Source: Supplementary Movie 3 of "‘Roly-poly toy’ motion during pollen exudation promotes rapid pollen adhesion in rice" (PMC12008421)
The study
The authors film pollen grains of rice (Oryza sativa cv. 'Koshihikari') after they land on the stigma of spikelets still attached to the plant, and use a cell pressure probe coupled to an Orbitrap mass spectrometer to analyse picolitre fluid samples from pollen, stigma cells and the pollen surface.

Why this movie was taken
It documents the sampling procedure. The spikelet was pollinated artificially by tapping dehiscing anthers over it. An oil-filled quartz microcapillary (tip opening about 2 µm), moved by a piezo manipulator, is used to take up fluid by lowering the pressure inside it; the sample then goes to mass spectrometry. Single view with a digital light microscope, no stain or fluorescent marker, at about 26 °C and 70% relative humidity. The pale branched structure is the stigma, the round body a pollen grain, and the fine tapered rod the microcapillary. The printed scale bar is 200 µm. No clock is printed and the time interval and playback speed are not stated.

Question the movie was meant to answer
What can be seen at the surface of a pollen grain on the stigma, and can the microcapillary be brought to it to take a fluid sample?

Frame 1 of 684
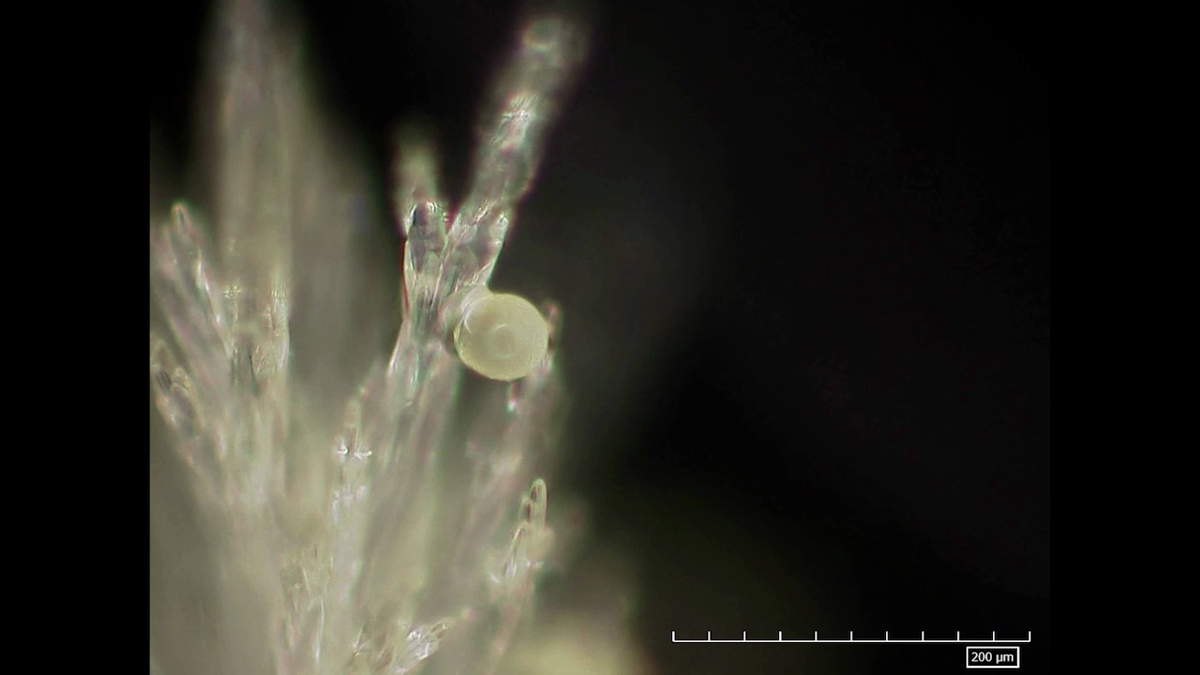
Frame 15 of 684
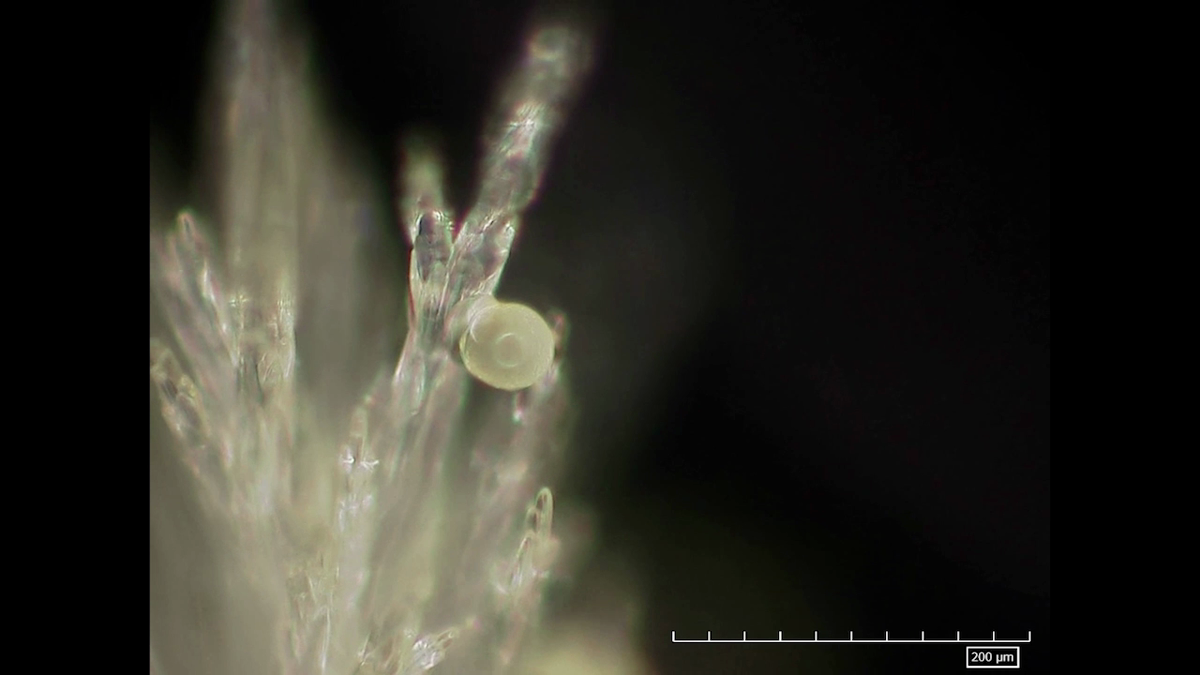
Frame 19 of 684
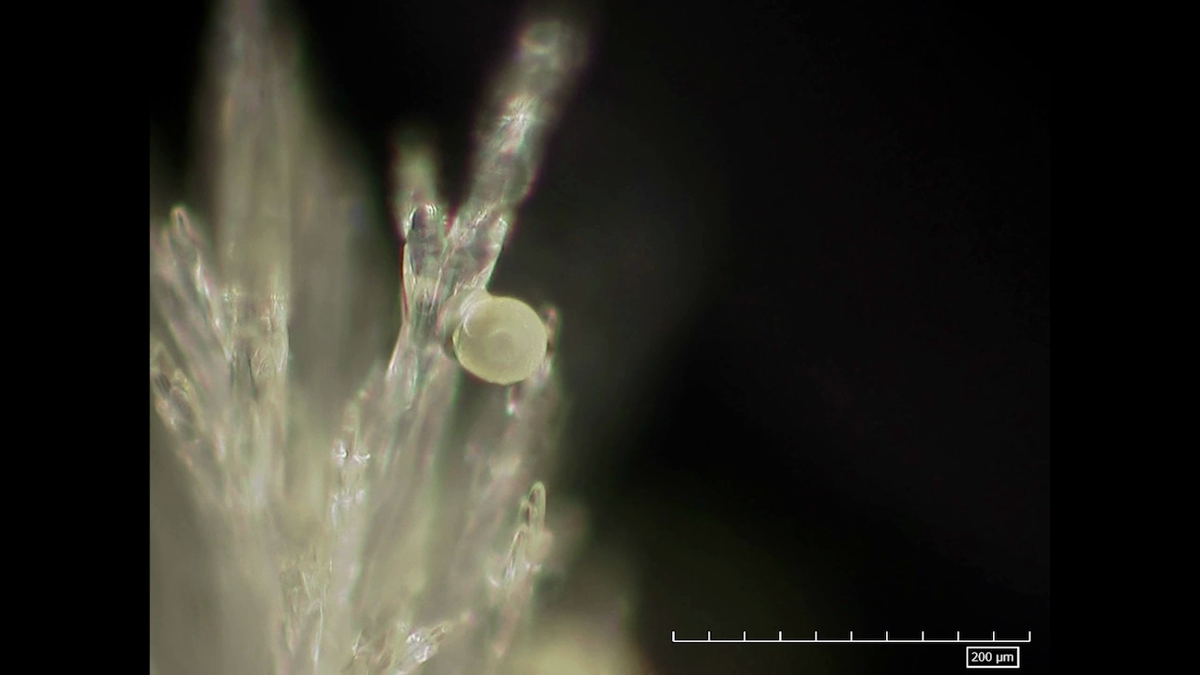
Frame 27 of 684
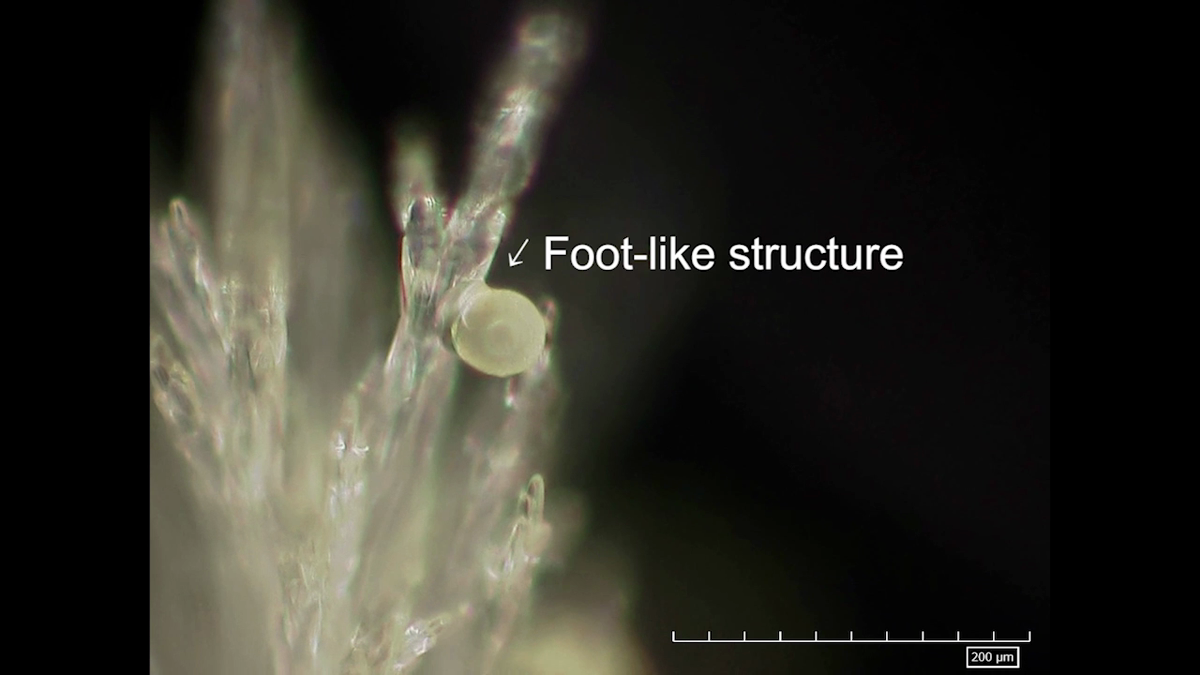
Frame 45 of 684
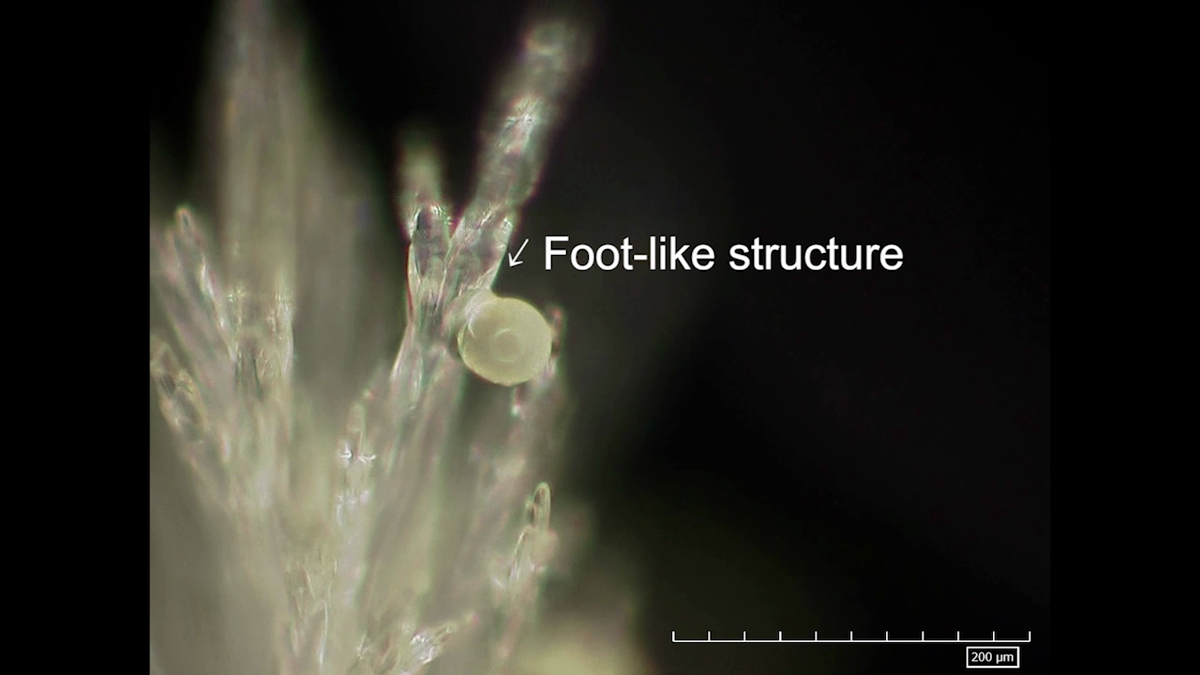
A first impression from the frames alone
The pollen 'foot' on a dry grass stigma is a mobile liquid body that a fine capillary can empty. Seen: a smooth, clear foot joins grain and branch from the first frame and keeps its shape until about frame 546. It then drains into the capillary by about 611 as the meniscus recedes, leaving a bare angle. The grain does not leak or collapse. Established: grass stigmas are dry, with little free secretion, and the feet described in Brassica are mostly pollen-coat material. Inference: this rice grain sits in a wet bridge that could serve as a water path and capillary glue, unlike a lipid-rich set adhesive. The authors' label assigns the fluid to pollen, and their other film shows droplets on free grain faces. This movie alone cannot separate pollen fluid from stigma fluid.

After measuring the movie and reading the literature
One rice pollen grain's wet foot, sucked away
In the one rice pollen grain filmed this way, the clear foot joining it to the stigma is a few picolitres of mobile liquid that a glass capillary takes up, and the authors already describe such feet as pollen sweat that has run down to the contact site.

Two things cannot be tested here: where this foot's fluid came from, and whether it carries water or glues the grain. No tracer was used, and the printed spectra are of exudate before foot formation. What can be tested is whether the foot is mobile liquid, in one grain and one sampling event.

It is. A clear wedge joins grain and branch from the first frame, before the capillary arrives. At about frame 547 a bright column enters the capillary, runs back quickly and stalls near frame 600. Over the same frames the wedge thins and rough stigma surface appears. The column keeps its length when the capillary is withdrawn. It holds about 3.5-7.4 pL, some 10-20% of the grain's 37 pL. Comparing frames with no capillary in the way, the foot side stood about 3 µm beyond the free side before sampling and about 1 µm after.

Several measurements limit this. The foot did not keep its shape beforehand: its outline rose from 1.8 to 4.7 µm. I first read this as continued filling, but the grain moved about 3 µm against the branch and focus fell, so that reading is withdrawn. The tip pushed the grain, the grain jumped at withdrawal, and the late view is softer. The fitted grain radius fell by about 4%; a lost film, true shrinkage and focus cannot be separated, so 'the grain does not leak' is not shown.

In Movie 1 a foot is seen on both focused grains late, and forms on a grain that lacked one before exudation in the one grain that can be judged. Movie 2 looks from above. A pierced stigma cell is unlikely, because the foot precedes the tip and no cell visibly collapses, but it is not excluded. A stigma share in the fluid is possible.

The source paper already states the main point. Aqueous exudates merge and run down to the contact site, surface tension of the liquid holds the grain and forms the foot, and the contact angle is measured as for a droplet. It contrasts this with the Arabidopsis coat-derived foot, describes suction of exudate and cites this movie, and shows sweating in oil and on tape, without a stigma. Its workflow drawing and volume traces agree. Nearest other paper opened: capillary adhesion by sugary bee-collected pollen fluid, a different system.

What remains is small: a formed foot, in 1 of 1 grain, can be mostly emptied, and its own chemistry is not separately reported in what I read. The finding is real, already in the source paper, and scored low.

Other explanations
1) Punctured papilla emptied of its sap: about 4%. Against, seen: the foot is there before the tip arrives and no branch cell visibly collapses. For: the tip touches close to the branch, no dye was used, and the late view is softer. 2) Fluid with a large stigma share: about 12%. Against: sweating without a stigma; no foot before exudation in 1 of 1 testable grain. For: the authors expect exudate and stigma apoplast to mix. 3) Oil from the capillary: below 1%, by timing. 4) Focus or grain movement making the foot seem to vanish: about 3%. For: focus fell and the tip pushed the grain. Against: liquid enters the capillary in the same frames and grain position against the branch changes by only about 1-2 px from 521 to 636. 5) Lipid pollen-coat foot of the Brassica type as the main body: about 3%; the authors call the exudate aqueous with strong hexose2 signals, plus some saturated fatty acids. Rivals 1, 2 and 5 concern source and content and may overlap.

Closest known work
PMC12008421 (opened) is nearest: same movie, and it already says the foot is formed by liquid exudate that can be drawn up. Left over: only that a formed foot, in 1 grain, can be mostly emptied, plus an approximate volume. PMC6435648 (opened at passages): sugary aqueous fluid from bee-collected dandelion pollen gives capillary adhesion under an oily layer; similar physics, but not grass exudate on a stigma. PMC7210763 (opened at passages): Arabidopsis dry stigma, pollen takes up water; no drained foot in those passages. PMC7005239 (not opened; title and abstract): same probe on rice pollen contents. The older reports of grass pollen sweating that the source cites (its refs 6-9) were not read.

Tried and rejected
Dropped: that the foot was still filling before contact. The outline rose only on the foot side, but the grain moved about 3 µm against the branch and focus fell. Dropped: silhouettes during contact, since the free-side control is spoiled by the capillary. Dropped: 'exposed in a sharp view', since sharpness declined. Not claimed: grain shrinkage of about 11%. Rejected: circle fits at 441-520 and rays 10-20 degrees to the foot side (missing values). Foot volume not measured, as one view gives no depth. Movie 2 gives no foot profile. Searches 18-22 and 29 found no other open paper with an emptied grass pollen foot; a failed search is weak evidence.

